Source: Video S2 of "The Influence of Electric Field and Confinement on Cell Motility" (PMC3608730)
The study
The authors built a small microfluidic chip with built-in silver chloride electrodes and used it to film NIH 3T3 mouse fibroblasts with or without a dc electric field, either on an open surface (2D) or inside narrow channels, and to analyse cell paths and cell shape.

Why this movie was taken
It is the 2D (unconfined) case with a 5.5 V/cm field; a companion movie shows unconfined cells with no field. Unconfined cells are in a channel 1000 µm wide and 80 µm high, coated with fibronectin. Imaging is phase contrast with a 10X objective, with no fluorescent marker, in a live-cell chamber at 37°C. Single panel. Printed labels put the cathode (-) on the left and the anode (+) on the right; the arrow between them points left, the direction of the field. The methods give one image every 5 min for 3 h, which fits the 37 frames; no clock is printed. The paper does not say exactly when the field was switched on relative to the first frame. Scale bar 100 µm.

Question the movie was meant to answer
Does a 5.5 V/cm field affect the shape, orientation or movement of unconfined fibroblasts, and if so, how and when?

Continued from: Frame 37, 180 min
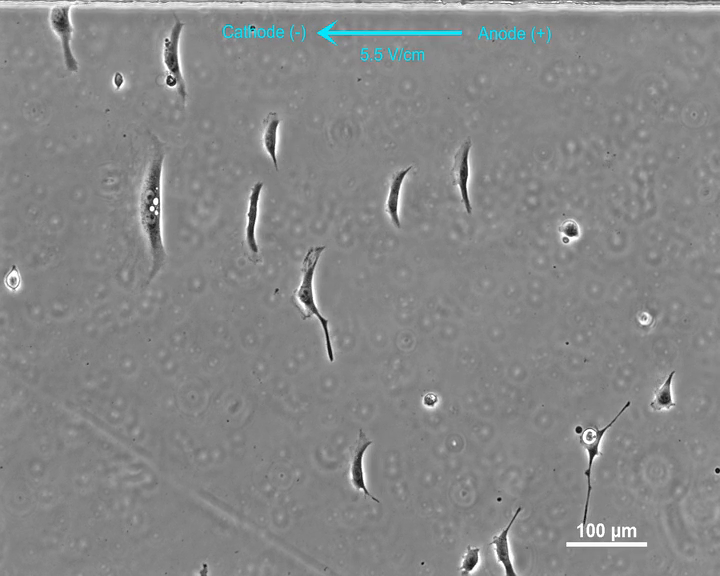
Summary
Fibroblasts crawl by coupling actin-driven protrusion to myosin contraction and adhesion turnover. At 0 min they were spread but shared no front direction. By 10 min several had withdrawn anode-side protrusions and built cathode-facing lamellae, and their nuclei had already shifted about 10–17 µm cathodally; more cells joined between 15 and 30 min. Rival fronts and attachments held some back, but the central cell moved about 2 µm/min from 10 to 20 min with its long tail attached, and again from 30 to 55 min after dropping it by 35 min. By 55 min many cells were crescents across the field, convex front toward the cathode and smooth rear toward the anode, probably a contractile actomyosin arc. The joined pair separated by 75 min without losing direction. Pace then fell unevenly: the central cell dropped to roughly 0.7–1.1 µm/min from 55 min and the large flat cell slowed after 65 min, although orientation held. The cell nearest the anode polarized late. Over 3 h most polarized cells travelled roughly 70–120 µm cathodally and the central cell about 200 µm; some rounded or anchored cells barely moved.

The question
With its companion, this movie answers the question largely. It clearly shows changes in shape, orientation and movement under the field. Reshaping and body movement are both visible by 10 min; the 30 min frame shows more cells following, the 55 min frame established crescents, and the 115 and 180 min frames persistent cathodal polarity with slower travel. All eight elongated cells measured at 115 and again at 180 min lay within 20° of perpendicular to the field. In the no-field companion, long axes stay scattered, and 13 tracked cells moved about 2 µm or less in the first 10 min and about 17 µm net over 3 h, in mixed directions. This supports the field as the cause, though it is one movie of each condition; field reversal would strengthen it. Responses are uneven, and some cells already lay steeply across the field at 0 min. Round cells that stayed put or drifted in opposite directions argue against uniform flow. True latency cannot be measured because the switch-on time is unknown; in other work 3T3 cells at 3 V/cm enlarge their cathode side within about 4 min (PMC11980103). The movie cannot identify the sensor.

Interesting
1. The central cell slowed after 55 min while staying cathodally oriented, so direction and speed may be controlled separately. I am fairly sure of the slowing, not of its cause. Neither its early tail nor later tail release changed its pace much, so weak traction or protrusion may be the limit. Traction-force imaging during field reversal, with medium exchange and viability controls, could test this.

2. A small body beside the long spindle's process, round at first, flattened by 20 min, before the spindle recoiled to the wall, then stayed attached to 180 min and shifted about 20 µm cathodally. It may be an anucleate fragment that still responds; my confidence is low, since it could be a small cell or passive drift. Nuclear and membrane labels, plus deliberately made fragments, would tell. In other work, keratocyte fragments migrate opposite to whole cells.

3. Large and small cells converged on the same crescent, but the large flat cell alternated protrusion with rear contraction. I am moderately sure. The crescent may need myosin tension between flank adhesions; live actin, myosin and paxillin imaging with blebbistatin or ROCK inhibition would test it.

